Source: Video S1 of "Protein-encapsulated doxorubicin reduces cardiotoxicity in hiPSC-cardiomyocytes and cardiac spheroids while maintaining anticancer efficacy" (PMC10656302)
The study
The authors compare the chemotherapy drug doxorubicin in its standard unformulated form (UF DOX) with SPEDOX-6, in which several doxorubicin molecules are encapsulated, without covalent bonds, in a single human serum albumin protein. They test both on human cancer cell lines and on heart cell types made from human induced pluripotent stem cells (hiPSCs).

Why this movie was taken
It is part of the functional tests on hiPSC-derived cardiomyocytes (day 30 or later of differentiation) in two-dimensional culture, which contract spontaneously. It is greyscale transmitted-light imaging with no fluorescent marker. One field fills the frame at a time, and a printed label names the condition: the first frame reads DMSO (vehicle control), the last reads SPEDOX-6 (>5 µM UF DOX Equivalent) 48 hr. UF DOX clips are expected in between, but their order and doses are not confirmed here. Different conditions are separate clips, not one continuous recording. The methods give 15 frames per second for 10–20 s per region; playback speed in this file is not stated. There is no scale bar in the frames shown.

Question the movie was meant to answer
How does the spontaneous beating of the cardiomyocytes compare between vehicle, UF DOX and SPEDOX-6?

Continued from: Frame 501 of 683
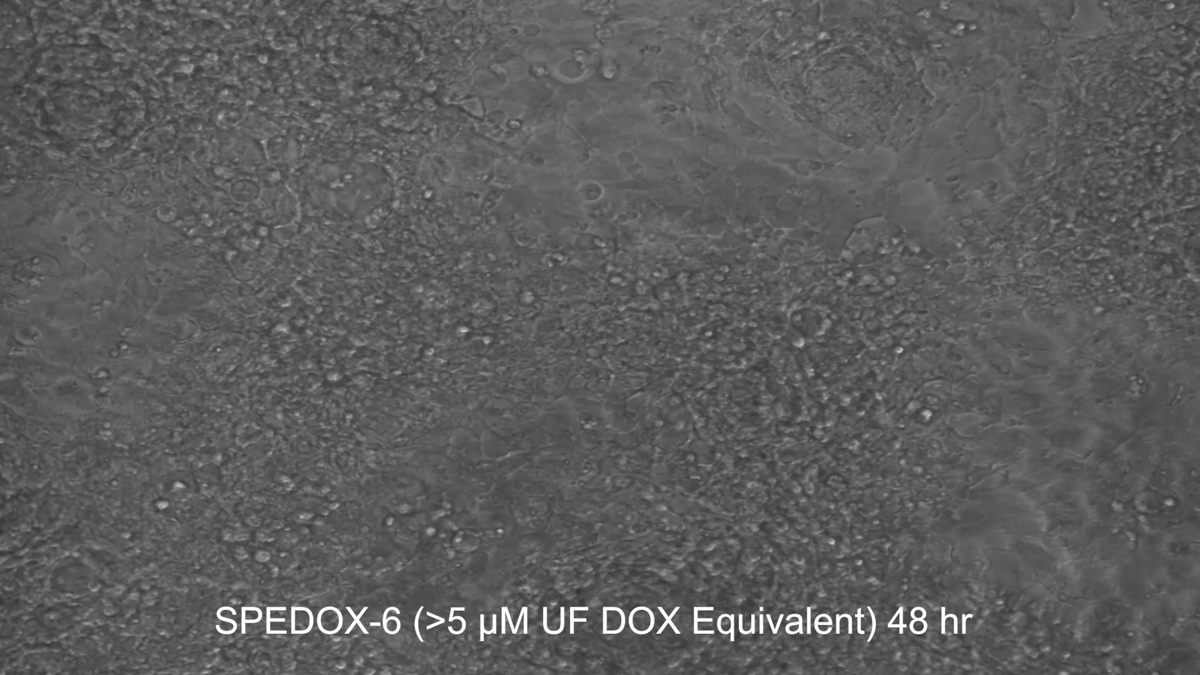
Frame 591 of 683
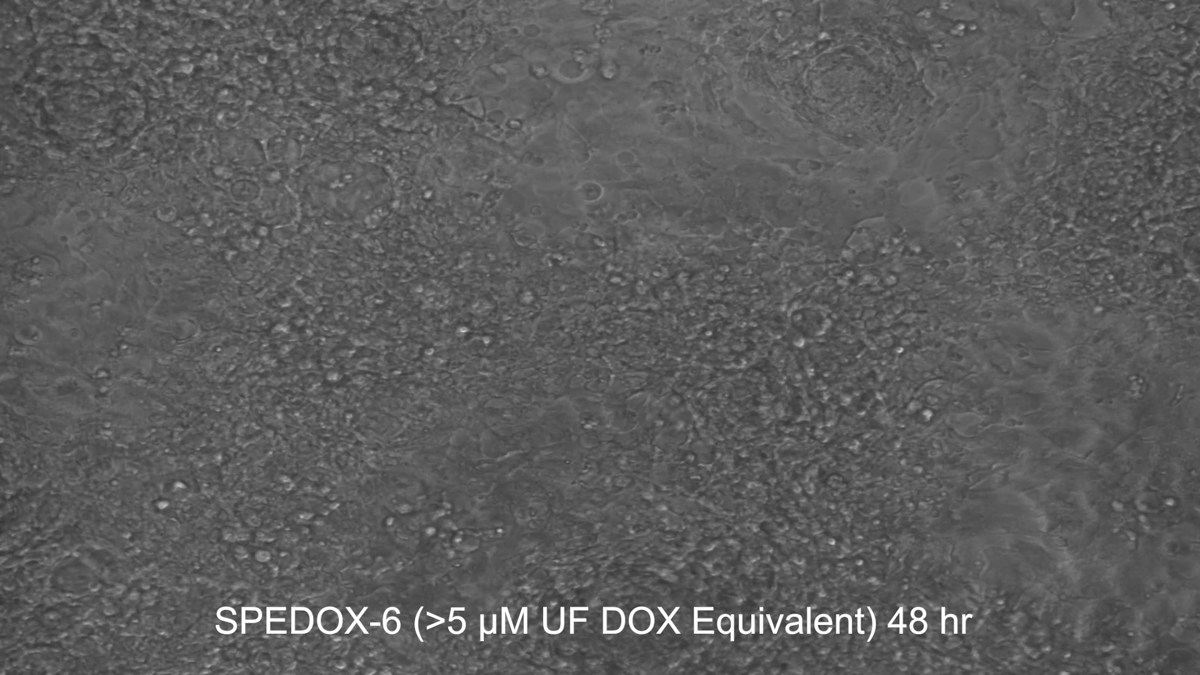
The SPEDOX-6-treated cardiomyocytes rest throughout this interval, as expected in a slowly beating sheet between contractions. After a last slight recoil to about frame 520, the bright cells, the dense patch and the flattened cells beside it keep their places to frame 591, and no beat occurs. The slow tail of recoil suggests that passive tissue finishes the return after active force has gone, with calcium cleared rather than held high as in contracture.

About 158 frames have passed since the last contraction began, just beyond the roughly 152 between contraction onsets in vehicle. If playback speeds match, this culture is beating no faster than vehicle and perhaps a little slower, but the next beat is needed to measure the interval. The slightly clearer ring-like contours at frame 591 come without displacement, so they do not mark a contraction.

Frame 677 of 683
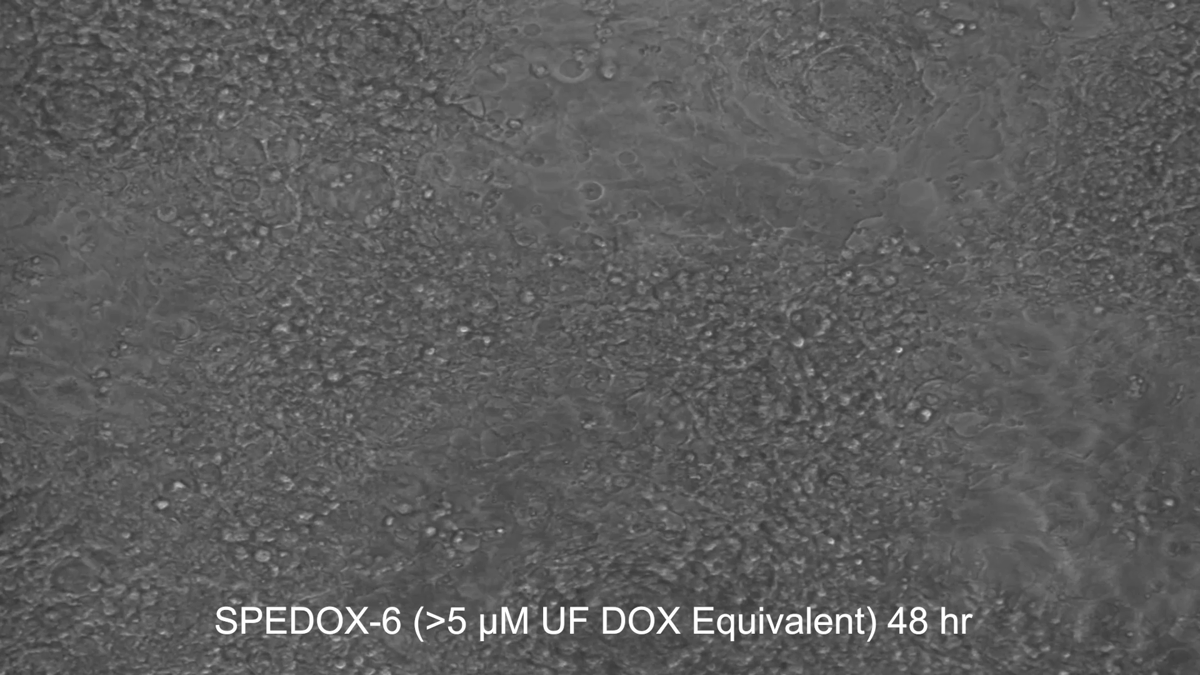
The SPEDOX-6-treated cardiomyocytes contract a second time, so their earlier movement was not an isolated twitch. The sheet rests until about frame 629, starts to shorten at about 631, peaks at about 645–649, has recovered half-way by about 658 and is near rest by about 670. The dense patch is again drawn away from the flattened cells beside it, and landmarks in the upper smooth area move in other directions, as before. Amplitude and the map of movement almost match the first contraction, so the same cells pull against the same anchorage from beat to beat.

Recovery shows that contraction remains reversible, probably with enough ATP and calcium clearance to release cross-bridges. The two onsets are about 197 frames apart with no beat between, against about 152 in vehicle. If playback speeds match, this is a cycle about 30 percent longer, while each contraction lasts only a few frames more. One interval per culture cannot tell drug-related slowing of pacemaking from ordinary variation between fields. Overall, this supports retained, near-vehicle movement where unformulated doxorubicin showed none, though not normal rate or force.

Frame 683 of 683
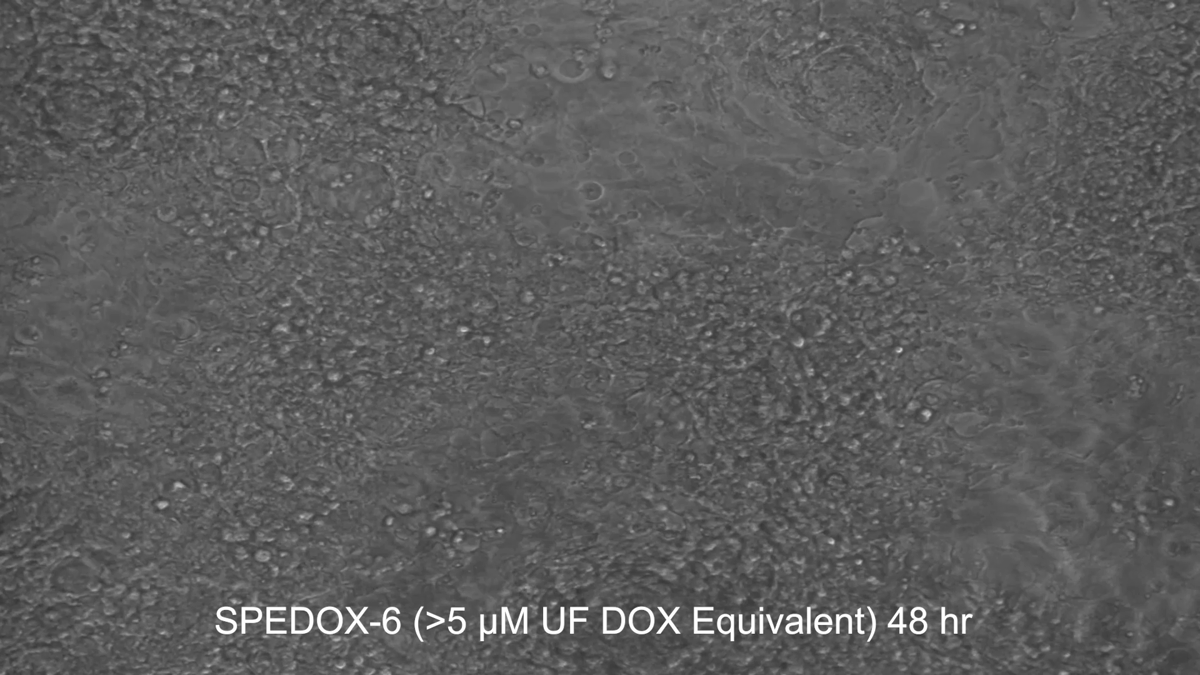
The SPEDOX-6-treated cardiomyocytes are at rest as the clip ends: from frame 677 to 683 the ring-like structure, the bright cells and the edge of the dense patch hold their places apart from a last trace of recoil. This fits diastole after the second contraction, with the shortened cells having recoiled rather than locked in contracture.

Across the three cultures, vehicle and SPEDOX-6 each show two reversible contractions, with similar extent of movement and onsets about 152 and 197 frames apart, and unformulated doxorubicin shows none in about 200 frames. Cells in SPEDOX-6 therefore keep working excitation, sarcomeres and relaxation across most of a patchy layer. The unformulated-drug clip is only about as long as one SPEDOX-6 cycle, so its silence excludes a vehicle-like rate more firmly than it excludes very slow beating. Slower or lower release of free drug from albumin is a plausible reason for sparing; lower free doxorubicin has been reported in mouse hearts given SPEDOX-6 [PMC11899045], but this movie does not measure it. With one field per condition, plating differences also remain possible, and equal force or rhythm to vehicle is not shown.

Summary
Human iPSC-derived cardiomyocytes beat without nerves: spontaneous depolarisation admits calcium, store release amplifies it, sarcomeres shorten, and calcium removal lets them relax. Gap junctions can spread the excitation, and matrix and adhesions help restore the sheet.

The vehicle culture (frames 1–211) formed a continuous layer and contracted twice, starting at about frames 15–17 and 169, peaking at about 23–31 and 179–181, and nearing rest by about 50 and 199. Most of the field moved; the dense region and the dome at the lower edge moved furthest.

After 48 hours in 5 µM unformulated doxorubicin (about 213–413), a separate culture showed packed, rounded cells around sparse patches and no contraction. Death, energy failure, disturbed calcium handling or lost excitability could each explain this.

After 48 hours in SPEDOX-6 (about 415–683), the layer was patchy but more connected. It contracted twice, starting at about 433–435 and 631, peaking at about 449–453 and 645–649, and nearing rest by about 478 and 670. The dense patch moved most, but most of the field took part. Excitation, contraction and relaxation therefore persist across much of that layer.

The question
The movie answers in large part. Vehicle and SPEDOX-6 cardiomyocytes each beat twice, with similar extent of movement and nearly identical patterns from one beat to the next. Cells in unformulated doxorubicin showed no contraction in about 200 frames. This supports beating lost or greatly weakened by unformulated drug and retained with SPEDOX-6, despite its labelled equivalent dose above 5 µM.

Retained is not the same as normal. Onsets were about 152 frames apart in vehicle and 197 in SPEDOX-6, a cycle about 30 percent longer if playback speeds match. One interval per culture cannot establish slowing, and displacement does not measure force. The unformulated-drug clip is only about as long as one SPEDOX-6 cycle, so very slow beating is not excluded. One field per condition leaves plating differences possible, and no pre-treatment recording shows that the drug-treated fields once beat.

The study's separate calcium-reporter clips after 72 hours fit this: transients recur in vehicle and, less often, in SPEDOX-6 at 5 µM equivalent, and none is seen in unformulated doxorubicin. In that clip the fault therefore appears to include calcium release or excitation, not only the sarcomeres.

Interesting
1. The SPEDOX-6 cycle is longer than vehicle (about 197 against 152 frames), while each contraction lasts only a little longer. Most of the difference lies in diastole, so mild slowing of pacemaking is a possible reading. Confidence is high that these two intervals differ in frames, low that the drug causes it. Longer recordings of many fields before and after treatment, or multielectrode arrays, would test this.

2. Thin, flattened outlines persist in sparse areas of both drug-treated cultures. They could be surviving non-myocytes, dedifferentiated cardiomyocytes or residual matrix. Confidence is moderate for flattened cells in SPEDOX-6, low in unformulated doxorubicin. Troponin, vimentin and viability stains would separate these.

3. In SPEDOX-6, neighbouring areas move in different directions during each beat: flattened cells next to the dense patch are drawn toward it, while those farther away hardly move. Force-generating islands may pull on passive, anchored tissue. Confidence is high for the repeated pattern, low for which cells generate the force. Calcium or voltage imaging with traction-force microscopy would separate active from passive movement.

